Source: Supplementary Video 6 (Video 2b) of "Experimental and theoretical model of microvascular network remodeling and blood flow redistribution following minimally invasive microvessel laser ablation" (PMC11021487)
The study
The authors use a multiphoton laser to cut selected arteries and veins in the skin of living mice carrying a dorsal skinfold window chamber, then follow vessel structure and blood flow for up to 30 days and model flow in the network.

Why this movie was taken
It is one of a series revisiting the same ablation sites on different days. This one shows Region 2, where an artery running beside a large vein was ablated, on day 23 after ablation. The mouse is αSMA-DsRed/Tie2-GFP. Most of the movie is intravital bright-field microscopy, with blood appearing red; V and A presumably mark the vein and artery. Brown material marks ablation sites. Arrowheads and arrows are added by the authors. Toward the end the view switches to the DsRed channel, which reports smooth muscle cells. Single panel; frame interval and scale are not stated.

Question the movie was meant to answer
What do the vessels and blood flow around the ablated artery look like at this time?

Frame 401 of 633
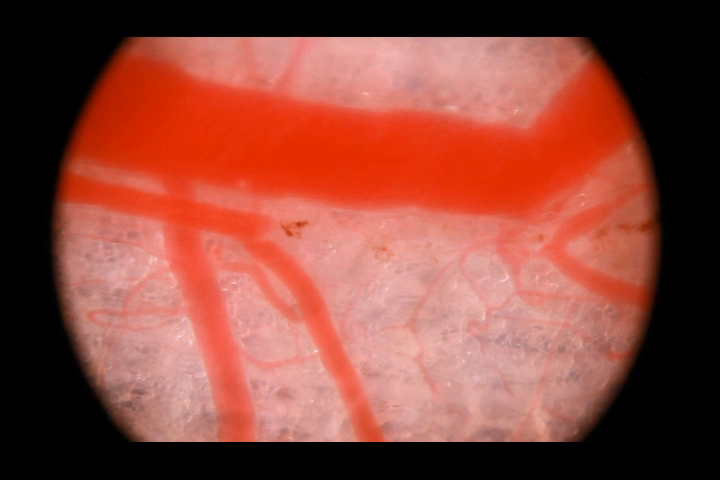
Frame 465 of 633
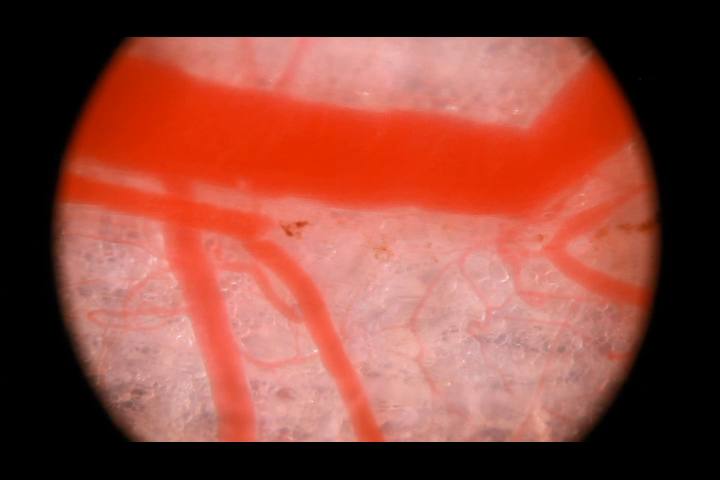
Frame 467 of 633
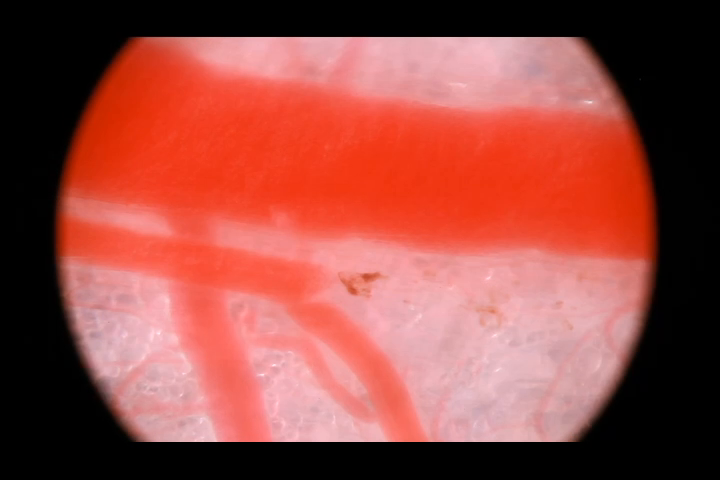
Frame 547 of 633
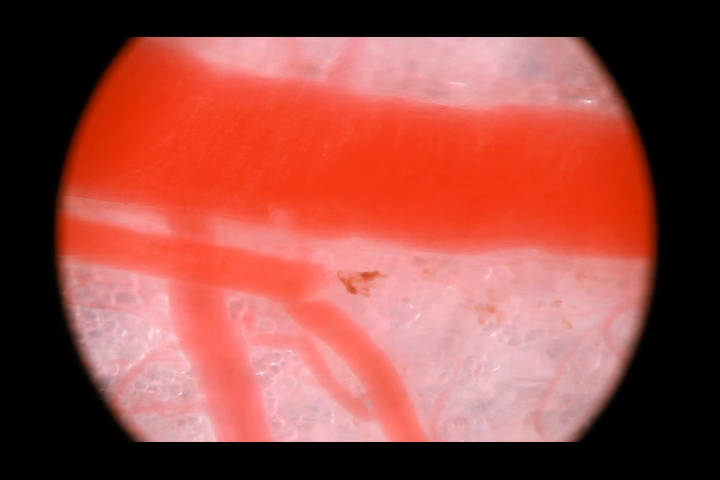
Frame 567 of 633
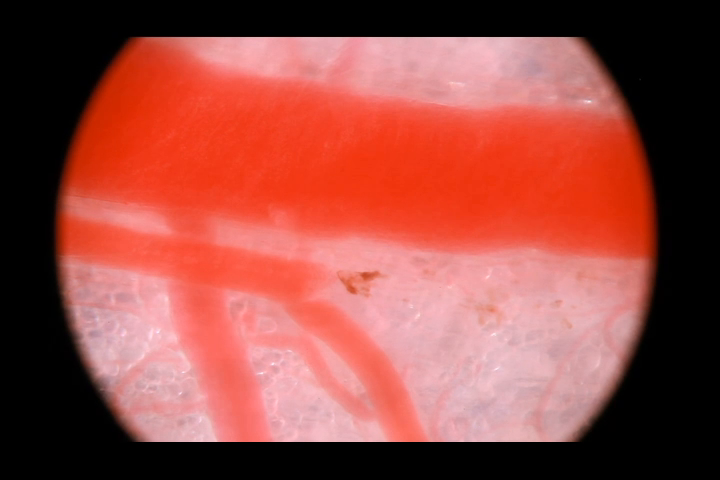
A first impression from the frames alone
The direction in which blood circulates in the stump may reveal the unreadable flow between artery and branch. Seen: in the notes, red cells move slowly outward along the stump wall nearer the vein, cross the tip and return along the branch-side wall (also frames 1 to 239), while the trunk and branch look too uniform to read. Known: in viscous flow past a short dead end, the main stream dips into the pocket and returns; a deeper pocket can instead hold a separate eddy turning the opposite way. Inference: the stump looks short relative to its width, so a dipping main stream would mean artery-to-branch flow. If a separate eddy fills it, the same circulation would mean branch-to-artery flow, that is, backward supply by a collateral. The dead end therefore works as a natural flow-direction indicator. It may also keep the sealed end from clotting.

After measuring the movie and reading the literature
Eddy in severed artery's stump; flow runs backward
In one mouse skin artery cut by laser 23 days earlier, blood turns slowly in the blind end, and cells on its wall part left and right in a way that suggests the artery is fed backward through its side branch, although the turning alone would not prove it.

What is not settled comes first. Flow in the day-23 trunk and branch was never read directly, no focal stack shows whether the eddy closes in depth, and a viscous-flow model gave the right sense but far too weak an eddy. This is one vessel in one mouse.

When an artery is cut, its blind end is usually taken to be still. Here it is not. In the zoomed view, cells move out along the wall nearer the vein, cross the tip and return along the branch-side wall, in 3 of 3 time segments; shuffled frames do not give this. In the wide view the outward and crossing legs appear in 6 of 6 blocks, while the return is weak and often within the residual motion of fixed tissue. Flux measured in the image plane does not balance. The turn is confirmed; its closure is not.

The first reader thought a short stump would be swept by the main stream, implying artery-to-branch flow, with a separate eddy under backward flow as the alternative. The evidence favours the alternative. Beside the trunk wall, cells move leftward, into the artery, in 8 of 9 day-23 blocks; further out they move into the stump in 5 of 9; both pass in 4 of 9. The pattern is inconsistent four pixels inside the wall.

Day 30 of the same vessel is a partial test, because the authors report backward flow that later reverses. Before reversal the leftward part is present in 5 of 8 blocks and after it in 0 of 3. A weak return leg is present before and absent after. A model driven backward gives a clockwise eddy and a split, though the split lies too far out. The paper says artery 6, which I take to be this branch, was reversed until day 30.

The vein-side motion alone is not a safe flow indicator. On day 30 it is outward before (7 of 8 blocks) and after reversal (3 of 3), and on day 6, with almost no stump, backward flow turns the other way. A leaking tip may explain day 30, but motion beyond the tip did not stay visible after reversal. On day 23 no outflow beyond the tip was measured.

Seen, then: a turn and a parting of cells at the wall. Inferred: backward supply as the cause. Untested: whether it prevents clotting. The source paper states the reversal but, in the text passages, captions, six figures and three supplements examined, not the stump's circulation. Eddies in dead ends are established physics; PMC11750375 is the nearest theory opened. This is a new example of a known kind.

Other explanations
A. Main stream dipping into a short stump, artery to branch (first reader's preferred reading): predicts rightward motion left of the split, as in 3 of 3 day-30 blocks after reversal; on day 23 it was leftward beyond chance in 8 of 9 and never rightward on the wall line. The two positive values 4 px inside (+0.04, +0.03) are within the null. Likelihood 0.07. B. Backward flow with outward motion drawn by a leaking tip: a model with a tip sink gives it, and the authors describe capillary flow near both ablated ends. Day 23 shows no outward motion beyond the tip, where values are inward or near zero, but a small vessel could be missed. Day 30 shows rightward motion beyond the tip in the earlier clips (r 0.1-0.5) but little after reversal, although the stump motion stays outward; that is unexplained. As sole cause on day 23 0.15; contributor 0.4. C. Drift, focus or compression: shuffled controls fail, but fixed-tissue residuals reach 0.5 px; below 0.03 for the zoomed turn. D. Aliasing: low near the split, where shifts pass smoothly through zero; a real risk at x below 285, where shifts reach the search limit.

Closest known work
Nearest opened: PMC11021487 (source; reversed branch flow, no eddy) and PMC11750375 (opened in part; Stokes flow in 2D bifurcations, separating streamlines and reverse flow in a child channel; theory, no sealed stump, no blood). PMC8795216 (opened in part): direction of flow beyond occlusions from contrast arrival, not from stump flow. Not opened, abstracts only: PMC9250523, laminar vortices in dead-end pores of a microfluidic model; PMC6775342, carotid stump syndrome ascribed to a vortex in a large artery and linked with emboli. Left as new: the turn and wall split seen in one living microvessel stump. No such report turned up in six searches of titles and abstracts, which is a limited search.

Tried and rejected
Direct direction in day-23 trunk and branch: no signal, although the same method reads day-6 trunk and branch (r 0.51, 0.35). Day 6 as a simple sign calibration: backward flow there turns the other way, which alone would have suggested forward flow on day 23; there is almost no stump. Narrowing the branch mouth in the model did not strengthen the eddy. The day-23 side loop runs from the branch toward the left, which does not tell the branch's supply. My earlier statement that the split is in all three wide-view blocks was too strong: retested in six blocks, both sides pass in 2 of 6. My earlier statement that day 30 shows no return is corrected: it does before reversal. First PIV attempt returned nothing. Clotting was not tested.

